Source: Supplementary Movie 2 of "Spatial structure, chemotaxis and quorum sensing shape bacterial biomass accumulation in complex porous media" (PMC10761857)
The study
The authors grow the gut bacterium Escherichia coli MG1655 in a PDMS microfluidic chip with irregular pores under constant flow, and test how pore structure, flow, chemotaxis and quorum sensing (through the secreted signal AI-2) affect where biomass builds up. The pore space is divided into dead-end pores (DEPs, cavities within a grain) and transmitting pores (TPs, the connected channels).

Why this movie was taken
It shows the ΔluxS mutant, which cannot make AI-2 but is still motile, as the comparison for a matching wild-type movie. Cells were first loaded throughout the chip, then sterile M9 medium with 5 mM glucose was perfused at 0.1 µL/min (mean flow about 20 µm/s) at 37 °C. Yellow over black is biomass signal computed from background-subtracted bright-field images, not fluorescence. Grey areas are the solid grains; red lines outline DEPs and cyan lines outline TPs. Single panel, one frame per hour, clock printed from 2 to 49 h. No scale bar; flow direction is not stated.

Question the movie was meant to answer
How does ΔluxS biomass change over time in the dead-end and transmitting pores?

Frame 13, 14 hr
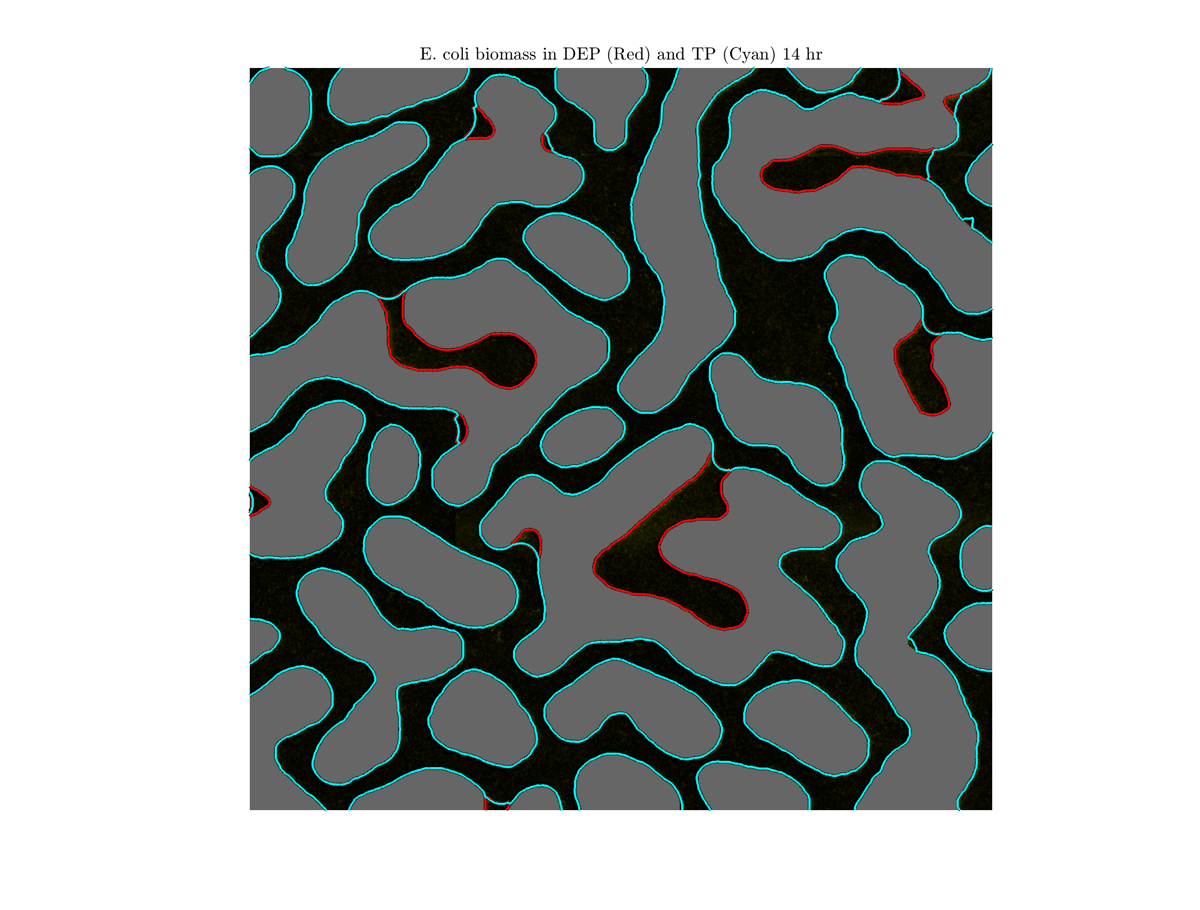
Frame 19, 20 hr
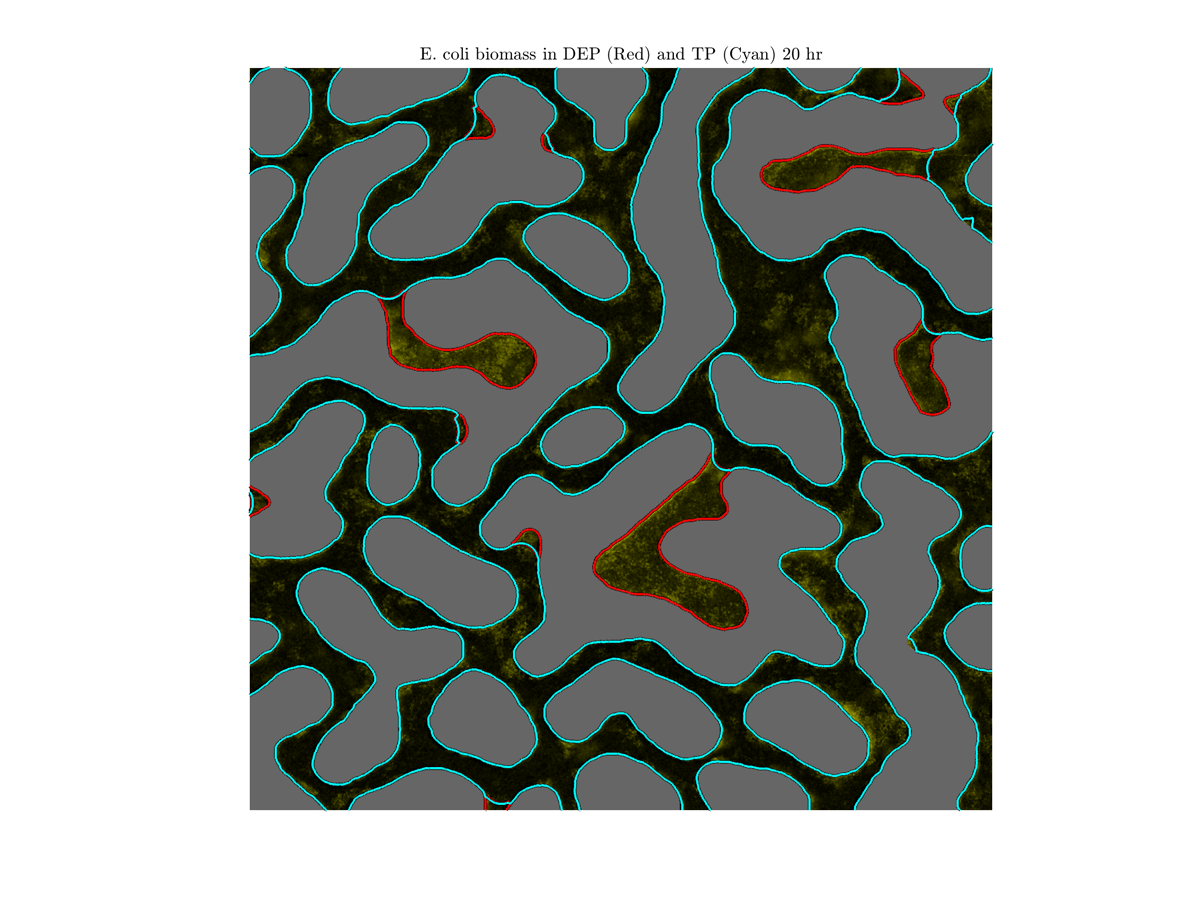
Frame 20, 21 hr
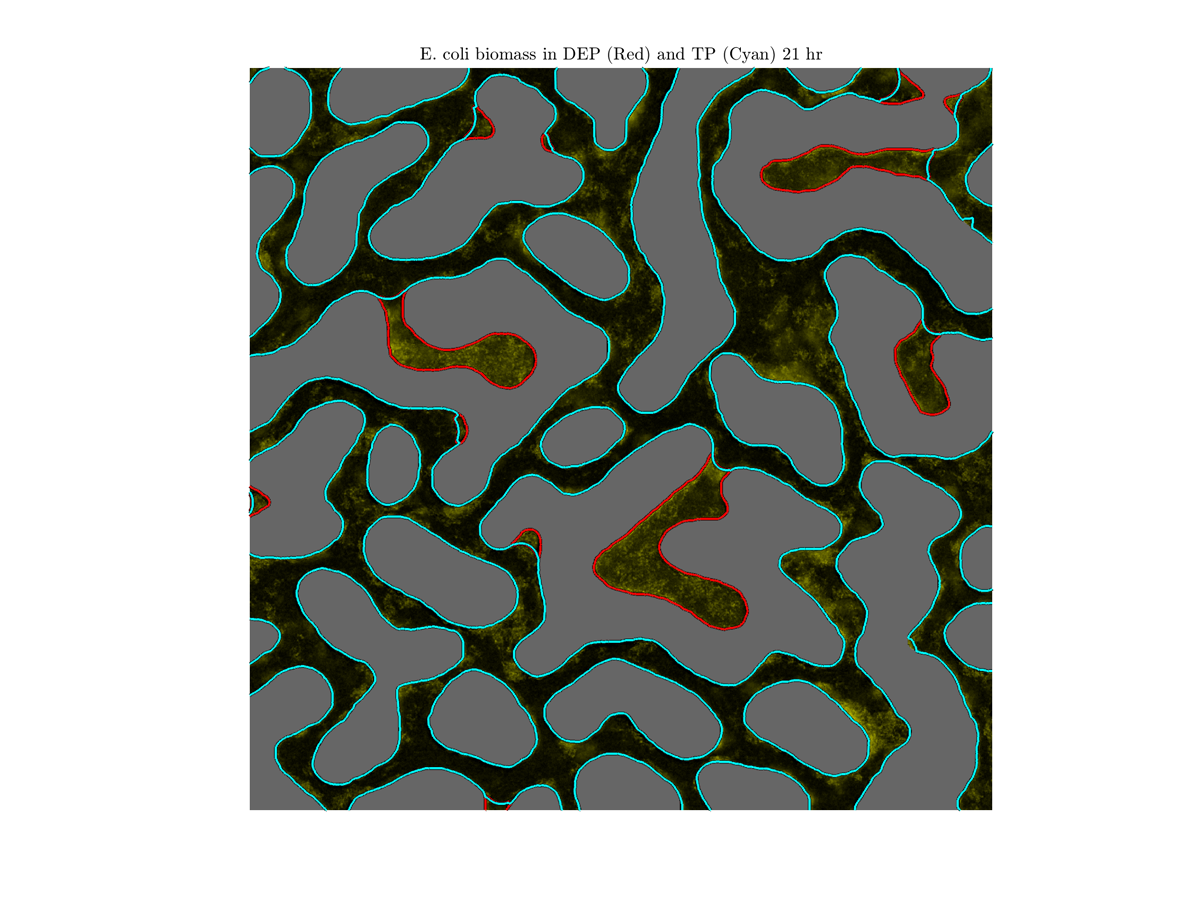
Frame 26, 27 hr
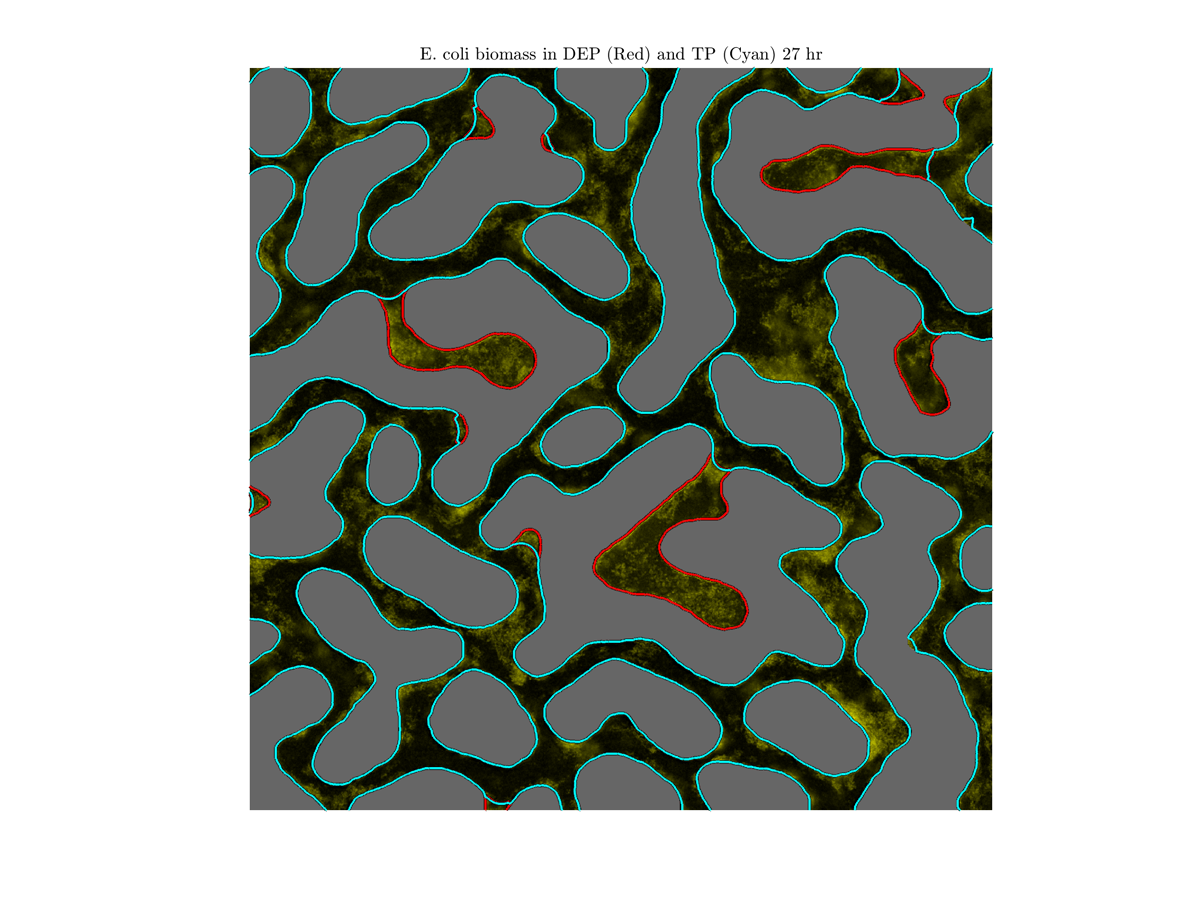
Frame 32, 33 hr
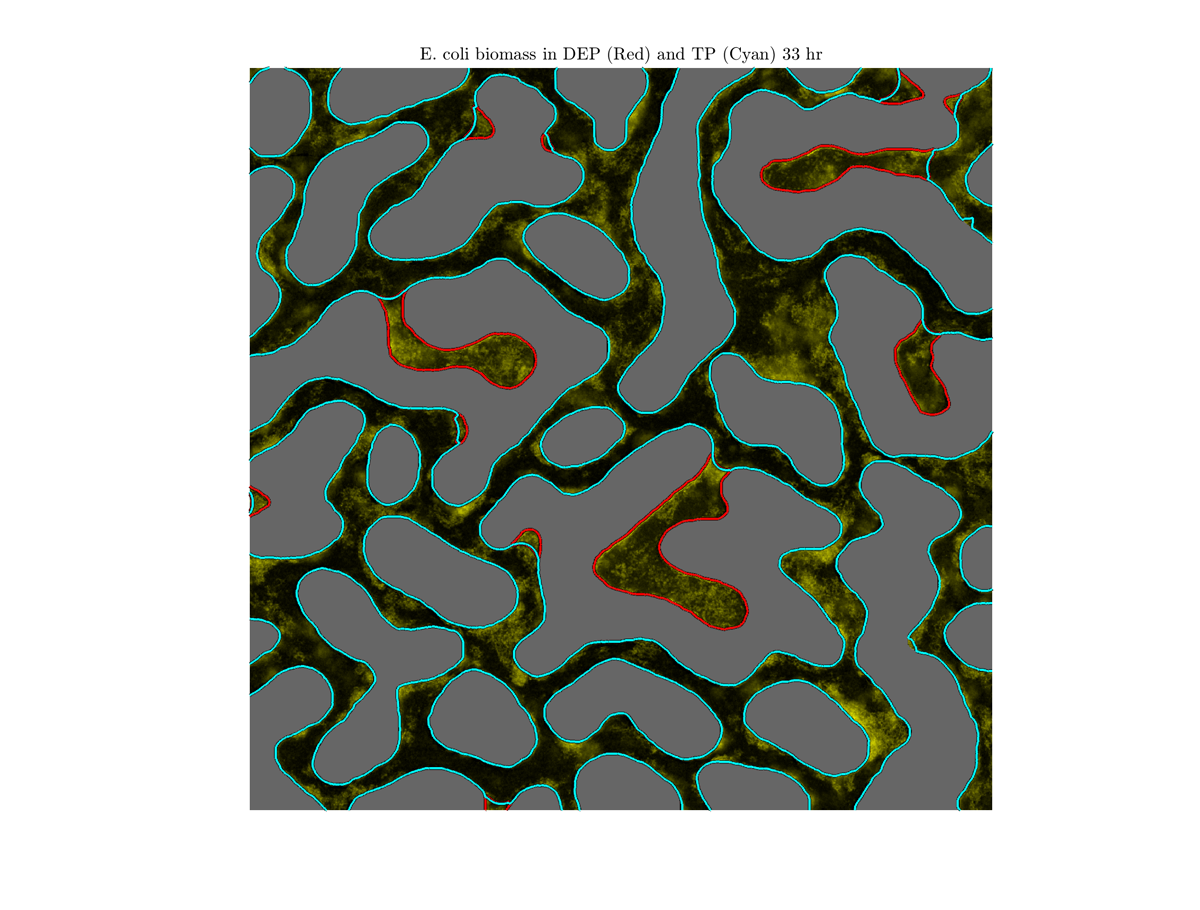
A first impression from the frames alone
Separate cavities stall and change from shifting to fixed texture in the same few hours. Seen: the cavity grain is rearranged hourly up to about 21 h and nearly fixed by 24 h, while mean cavity signal stops rising until 27 h and interiors become patchy. This happens in cavities with different shapes and mouths. Inference: swimmers may settle or stop swimming in response to a shared cue such as oxygen or glucose falling below a threshold, or a density cue other than AI-2. Because the mutant makes no AI-2, that signal cannot be the trigger.

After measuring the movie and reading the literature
Bacteria freeze in channels first, cavities hours later
In one film of the mutant that cannot make the signal AI-2, growth nearly stops in channels and cavities together at about 21 hours, and the bacterial pattern then becomes fixed in the channels by about 23 hours but roughly 3 to 6 hours later in the depths of three of the four large dead-end cavities.

What could not be tested comes first: one ΔluxS run and one field cover these hours, frames are hourly, and no oxygen, glucose or flow record exists for this mutant. Swimming and cause are therefore inference.

The first reader's observation holds. All four large cavities stop brightening at 21 h and stay flat until 26-27 h, and in all four the hourly texture correlation rises from 0.14-0.25 to about 0.9 or above by 28-30 h. Hourly change falls while contrast grows, drift is at most 0.1 pixel, and brightness and contrast show no step. Wild-type cavities at equal brightness and higher contrast correlate at only 0.06-0.35, in 10 of 10 cavity-hours. Movie 4 shows the run-up: correlation in its single ΔluxS cavity falls to 0.14 by 19 h.

Two corrections follow. The event is not special to cavities: channel growth breaks at the same hour, and 69 of 76 channel tiles make their largest jump in the 22-23 h step. Nor are cavities simultaneous: the short one fixes with the channels, and three fix later in their depths. In those three the mouth third precedes the deep third under all 12 settings tried, by 0.5-7.3 h; in the short one under 9 of 12. Channel pixels matched for brightness and contrast reach 0.88 at 23 h against 0.46 in deep cavities.

Some measurements go against a tidy wave. A steady trend with depth is present in only two of four cavities. Channels never fell as low beforehand, so a fixed threshold favours them, and at the strictest threshold a few channel tiles are late. Channel signal does not drop on fixing, so washout is not seen.

I infer that demand outgrew supply across the field near 21 h and that loose cells then persisted longest in stagnant depths. The growth break is in the three-replicate curves, and more glucose raises wild-type channel biomass. A flow disturbance remains possible. A shared resource cue is plausible, but the order opposes one failing first in cavity depths, as in oxygen-starved droplets or, for AI-2 uptake, the wild type here.

The paper plots the growth break and states that ΔluxS colonies are sessile and alike in both pore types. It gives no fixing time or order in the figures and text I read, nor did my searches find one. The decisive test is video-rate imaging at mouth and blind end, 20-30 h, in replicates with flow and oxygen recorded.

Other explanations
1. Signal-to-noise alone: under 3%. RMS change falls as contrast rises; matched TP and deep cavity differ, 0.88 v 0.46; wild-type cavities at equal mean and higher contrast give 0.06-0.35 in 10 of 10 cavity-hours.
2. Run-specific disturbance, such as flow slowing at 22-23 h: about 20%. For: 69 of 76 channel tiles jump in one hour. Against: growth breaks 1 h earlier and in the n=3 mean with a small SD. Not testable: fixing in replicates, flow record.
3. Resource exhausted first deep in each cavity, stopping swimmers there: about 10%. For: wild-type oxygen is lowest in DEPs (Fig. 5f). Against: depths fix last in 3 of 4 cavities. Whole-field oxygen loss stays within the best account.
4. Crowding or jamming: about 5%. Against: sparser channels fix first; denser wild-type cavities keep changing through 35 h.
5. Programmed sessile switch (c-di-GMP, curli, stationary phase): about 10% as sole cause; it could also be how cells settle. No reporter data for ΔluxS.

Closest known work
PMC10761857 (source, opened) is nearest: growth break plotted, sessile ΔluxS colonies stated, wild-type sessile switch linked to resource limits starting at the cavity bottom. Left as new: the timing of fixing and its channel-early, depth-late order in ΔluxS.
PMC12541401 (opened, passages): confined E. coli form an immotile anoxic core in a motile shell. Same: confinement, loss of motion. Differs: droplets without flow, interior stops first; here depths fix last in 3 of 4 cavities.
PMC11238424 (opened, passages): growing motile E. coli jam into a glass at area fraction about 0.88, seen by image differences. Differs: density-driven; here sparser channels fix first.
PMC5056481 (opened, passages): AI-2 chemotaxis drives autoaggregation; ΔluxS aggregates weakly and was less motile in that strain, whereas the source reports equal swimming. No flow, no late fixing.
PMC6597062 (abstract opening only): biofilm in a porous network; fixing order not seen in it.

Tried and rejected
Signal-to-noise; drift; focus or exposure step; saturation: none in ΔluxS, but 27% of wild-type UR pixels in the last frame, so late wild-type correlations were not relied on. Gradient of TP fixing time along x or y: none, median 23 h in every strip. Exact rescaling of a frozen picture after 26 h: only approximate in cavities, r 0.84-0.91 by 36 h, 0.80-0.89 by 49 h. A clean depth front in all four cavities: rejected, 2 of 4 only. A check failed on an import. In a check, channel regions of Movies 3 and 4 include grain, so only DEP values were used. Small DEPs were not measured.

